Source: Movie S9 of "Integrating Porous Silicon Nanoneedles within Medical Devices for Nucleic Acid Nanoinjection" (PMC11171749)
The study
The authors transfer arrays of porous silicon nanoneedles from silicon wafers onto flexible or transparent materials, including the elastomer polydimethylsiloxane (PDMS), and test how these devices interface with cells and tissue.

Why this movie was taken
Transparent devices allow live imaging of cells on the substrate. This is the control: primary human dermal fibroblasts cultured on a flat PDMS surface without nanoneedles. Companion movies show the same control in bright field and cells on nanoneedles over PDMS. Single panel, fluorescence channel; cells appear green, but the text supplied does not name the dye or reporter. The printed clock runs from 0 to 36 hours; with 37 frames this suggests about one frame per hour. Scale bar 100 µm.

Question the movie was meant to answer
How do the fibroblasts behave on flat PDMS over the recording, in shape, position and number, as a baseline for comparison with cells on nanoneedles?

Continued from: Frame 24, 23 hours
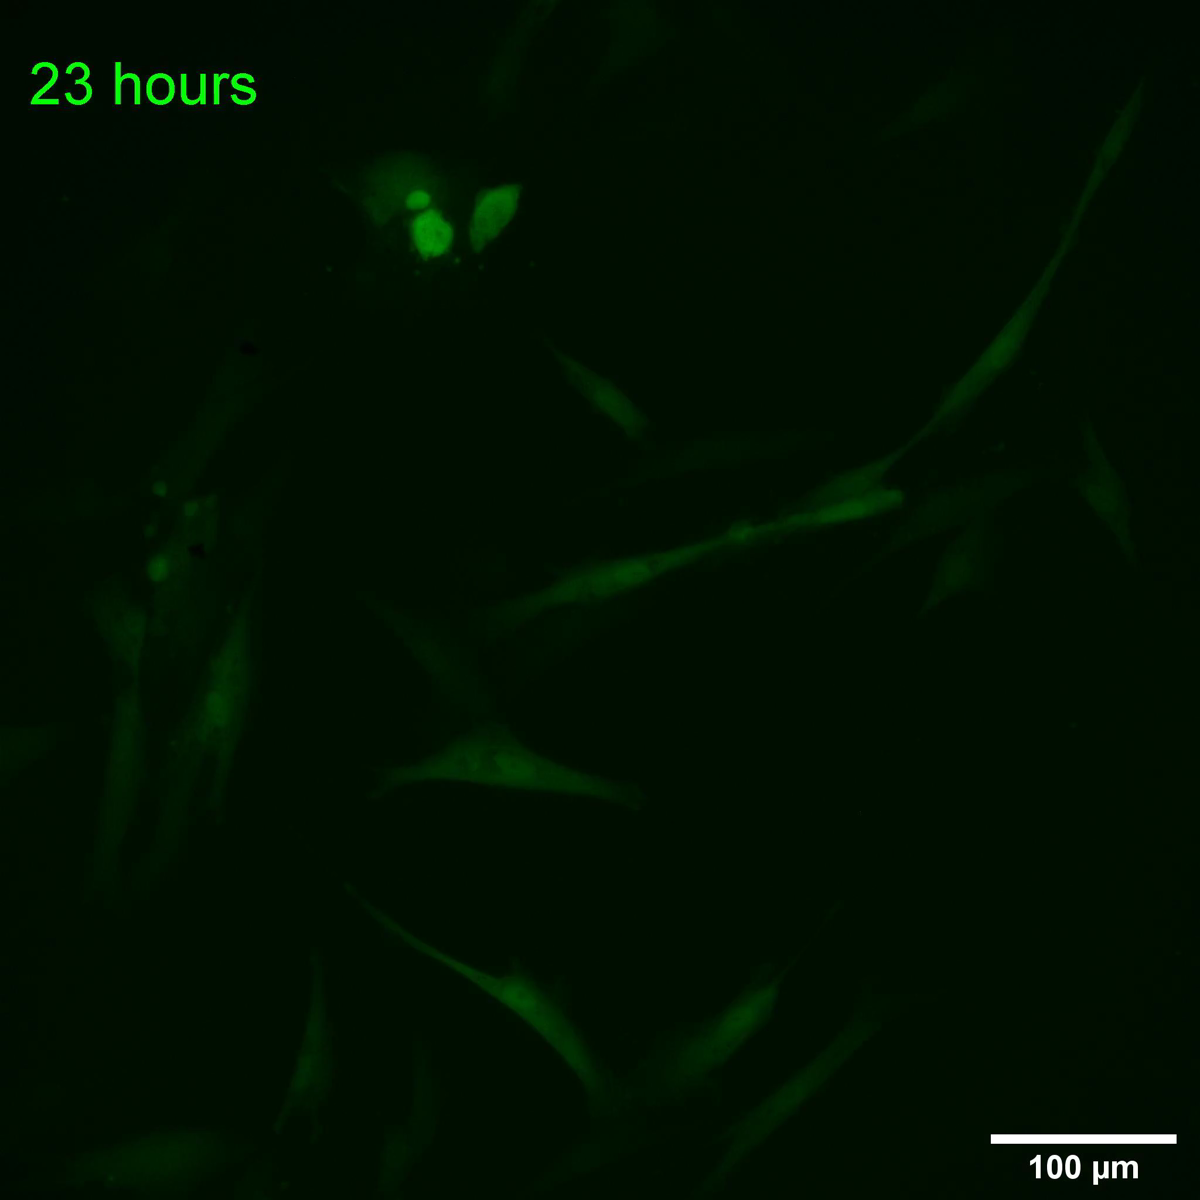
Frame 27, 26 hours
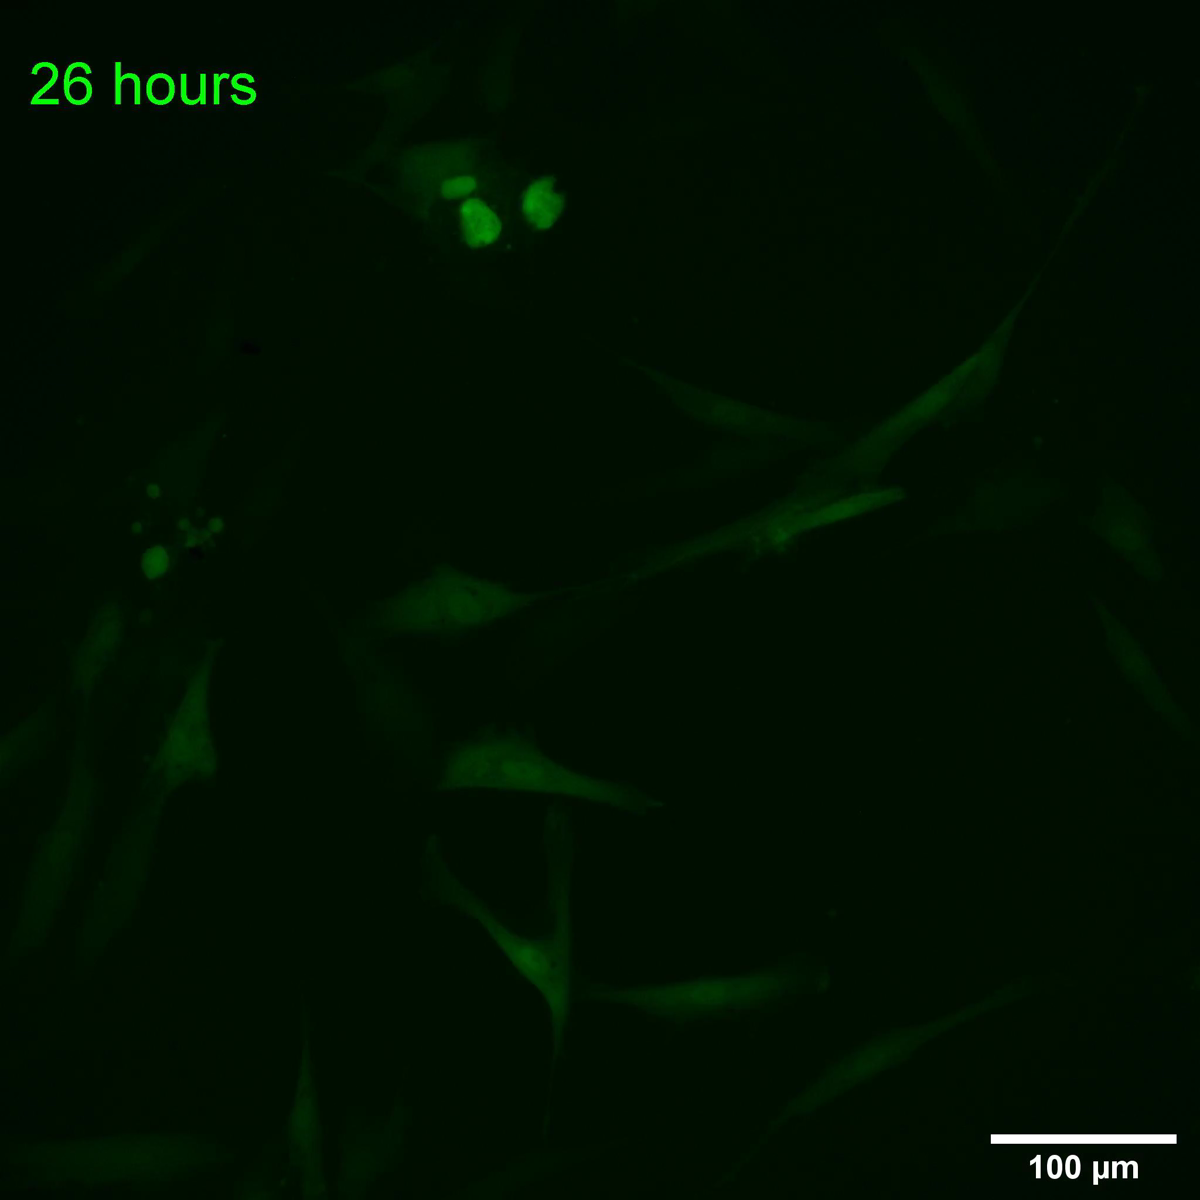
The fibroblasts are resolving their tugs-of-war by releasing one end, and some turn away from neighbours. The mid-field cell dropped one long-held tip by 24 hours, shortening about 25 µm. Its bulge persisted with a ragged edge as the faint neighbour moved off, so the bulge is probably a true lateral lamella rather than overlap.

The former lower-left spindle recoiled at its upper tip by 24 hours, then rebuilt a fan there and held a second upward branch, though an overlapping cell could contribute. The once broad-fronted cell closed on its lower end, touching or overlapping it at 24 hours, then swung round and opened a broad front facing away by 26 hours, consistent with contact inhibition of locomotion, a response first described in fibroblasts (PMC4761371). In the row of spindles on the right, the leading cell crawled about 85 µm out ahead, drawing its tail into a long thread that still reaches the cell behind.

The bright top-group cells shifted together about 25 µm with the faint cell beneath them, so it probably carries them; one rounded up and became notched, consistent with dying. Over the left aggregate, round bodies stayed put as fibroblasts moved away, favouring cell remains or debris.

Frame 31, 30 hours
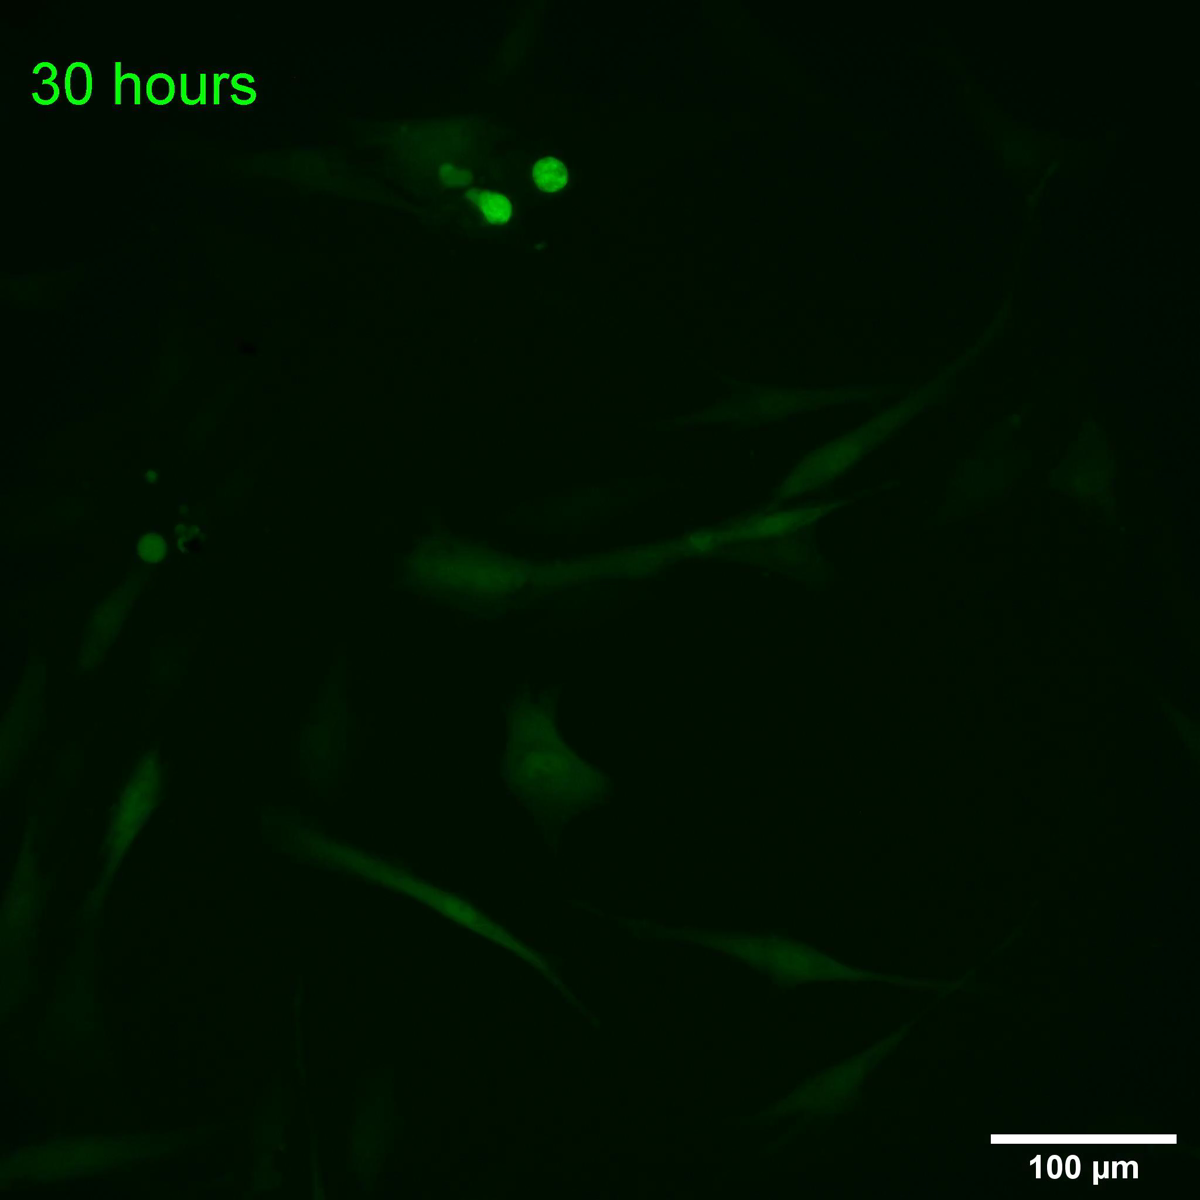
The fibroblasts are settling competing protrusions into new polarity axes, and the winning front often arises from a side. The former lower-left spindle dropped its lower tail by 27 hours while both upper arms still held. It lost one arm by 28 hours and drew out along the other into a spindle about 200 µm long. The mid-field cell withdrew its old tip and now protrudes upward, supporting a true lateral lamella that has reoriented it.

The cell that had turned away ran toward the lower-right spindle and became multi-cornered as they met at 28 hours. Over the next two hours it backed off about 30 µm and elongated again, while the other cell's body slid about 50 µm down its own axis, leaving its near end as a thin tail that still crosses the first cell's process. Mutual withdrawal fits contact inhibition of locomotion, although the persisting crossing means the contact did not block every protrusion. The thread-tailed cell stalled and slipped back about 20 µm in the last hour.

The notched bright cell became ragged, then a mottled sphere about 19 µm across by 29–30 hours, and its small companion shrank. Dying remains likeliest; mitotic rounding is possible, but no division has been seen.

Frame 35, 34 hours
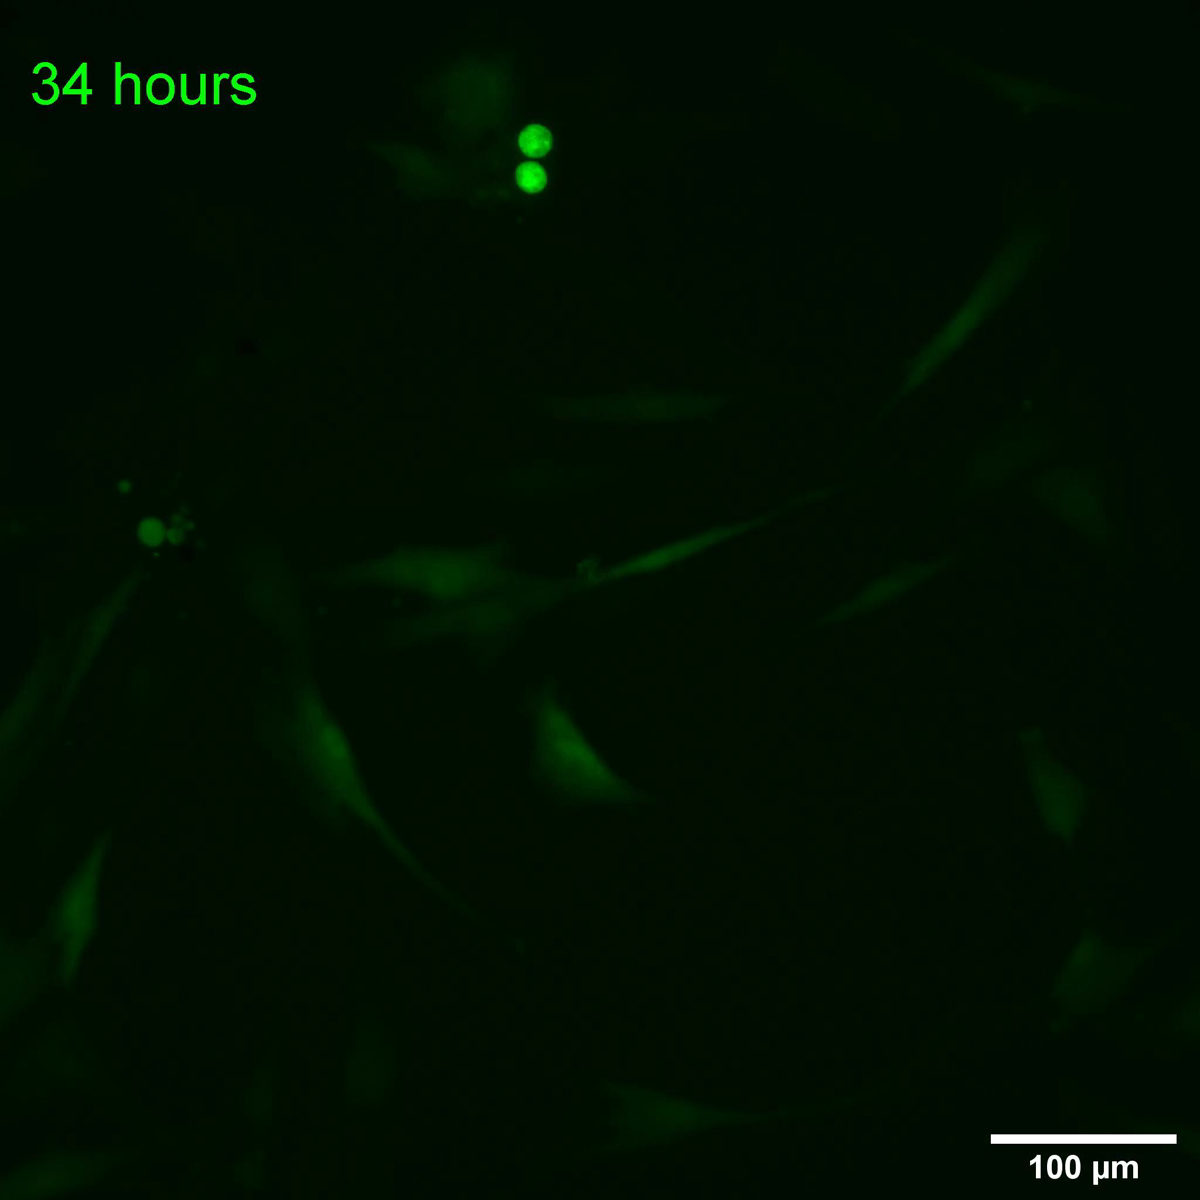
The fibroblasts have added proliferation to migration: this is the first convincing division. The cell that had backed away from the lower-right spindle was still a long spindle at 31 hours, its thin leading process running far to the right. By 32 hours it was gone, and a touching pair of round bodies, each about 16 µm wide, lay along that process, about 125 µm from its last body position. By 33 hours the pair had flattened, and now two pointed cells sit about 90 µm apart. The pair carried nearly the same total label as the spindle, and the companion bright-field movie shows the other cells nearby, almost unlabelled, still in place, so the spindle is very probably the mother even though its rounding fell between frames. Mitotic cells dismantle most adhesions, round up, then respread after cytokinesis; residual adhesions could explain how fast these flattened.

The top group contrasts: the second bright cell lost its tail and rounded by 31 hours, and both spheres have stayed mottled and undivided. Such persistence argues against ordinary mitosis and favours dying cells, though arrest is possible. Their small companion shrank and disappeared.

The former lower-left spindle dropped its tail by 31 hours, and its body moved about 50 µm, then turned upward and drew out a new tail.

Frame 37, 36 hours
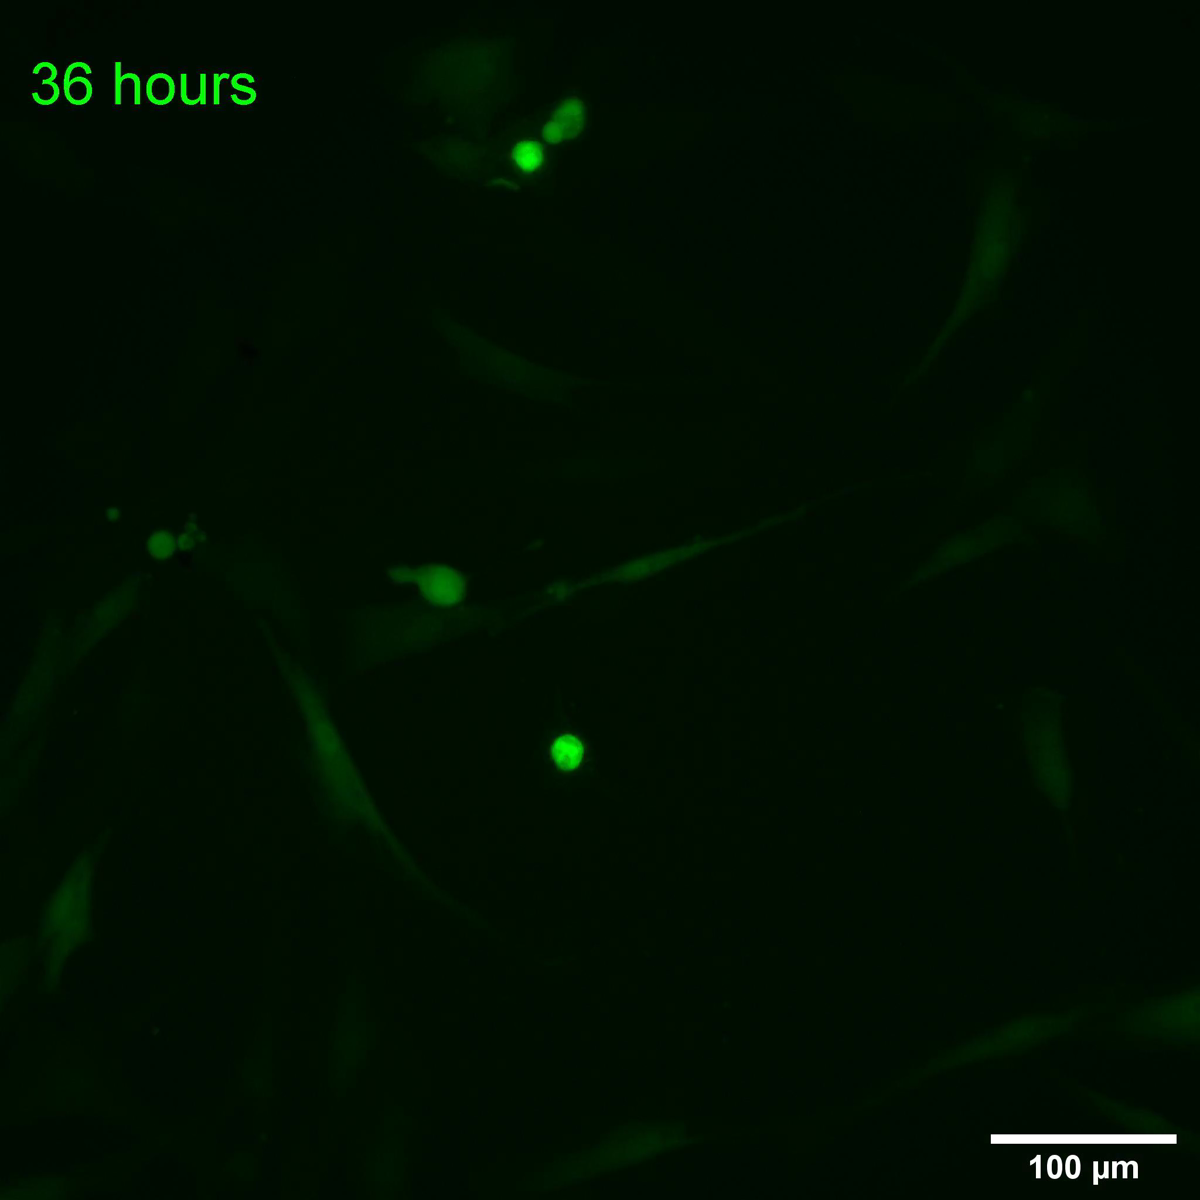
Two well-spread fibroblasts abandoned adhesion within the last hour, going from flat to round as cells do on entering mitosis. At 35 hours the mid-field cell was still a broad, pointed wedge; by 36 it is a bright sphere about 18 µm wide. The cell above and to its left rounded too, leaving a short stub, probably an unretracted process. Rounding thickens each cell, which could account for much of the brightening. Mitosis is plausible after hours of healthy migration, but detachment or death could look alike, and the recording ends before either divides.

In the top group, one long-lived sphere dimmed and became lobed while its partner stayed round. This fits blebbing or fragmentation in a dying cell, although late, uneven cytokinesis is possible.

The presumed daughters on the right look like ordinary migrating cells: the upper stays elongated and the lower probably stretched into a spindle. Flat PDMS therefore supported spreading, dispersal, sustained migration and probably division, alongside some likely cell loss.

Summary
Dermal fibroblasts depend on anchorage: integrin adhesions let actin push edges outward and let myosin pull the body along, while cell–cell adhesion and cortical tension keep unattached cells round and clustered. At 0 hours nearly every labelled cell was round or in an aggregate. Thin lamellae appeared by 1 hour, several cells had spread by 3 hours, and between 3 and 9 hours aggregates opened as substrate adhesion probably outcompeted cell–cell attachment. From 9 to 16 hours cells became long spindles that fanned at the front, stretched, and released their tails. From 16 to 30 hours they stalled, reversed or opened side fronts, and some backed away from neighbours, consistent with contact inhibition of locomotion. One very probable division appeared at 32–34 hours; its rounding fell between frames, but the pair carried nearly the same label as the spindle that vanished. By 36 hours two spread cells had rounded abruptly, perhaps entering mitosis. Throughout, a minority stayed round, became mottled or broke into small bodies, which suggests local cell death. One round cell, apparently riding on a spread neighbour, vanished at 20 hours and left a granular remnant.

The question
The movie answers the question partly. Shape is clear: round cells and aggregates at 0 hours become mostly spread cells by 7 hours and elongated or multi-cornered cells by 13–26 hours, with some round cells at 36 hours. Position is also clear: cells leave their aggregates and crawl tens of micrometres within hours, spreading across the field without forming a continuous layer. Number is unresolved. More separate cells are visible at 13–36 hours, but aggregate dispersal and traffic across the field edges could explain most of this, with one probable division and some losses. The companion bright-field movie of the same field shows spread cells that are almost invisible here, so fluorescence undercounts cells and could miss divisions. This is one control field, so alone it cannot show a nanoneedle effect.

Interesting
First, the division at 32–34 hours and two roundings by 36 hours come late and close together. Cells released from aggregates or quiescence might be entering their first cycle in loose synchrony. Confidence is low, with so few events and with death or detachment as an alternative for the roundings. A cell-cycle reporter, a chromatin marker and faster, longer imaging would test it.

Second, migration fronts often arise from a former rear or side after an end recoils (20–30 hours). Weak or uneven adhesion to PDMS may make polarity unstable. I am confident of the reversals, unsure of the cause. Compare fibronectin-coated and uncoated PDMS using paxillin imaging and traction measurements, with myosin inhibition.

Third, the persistently round cells sit on or among other cells: the isolated one lay on a flat, faint cell from about 5 hours until it vanished at 20, the mottled pair shifted with the top group, and round bodies appeared where a lobe of the left aggregate shrank at 23 hours. Cells held off the PDMS by neighbours may fail to anchor and die slowly; alternatively, they were unhealthy from the start. Confidence is moderate. Annexin V, a caspase reporter and seeding as single cells would test this.

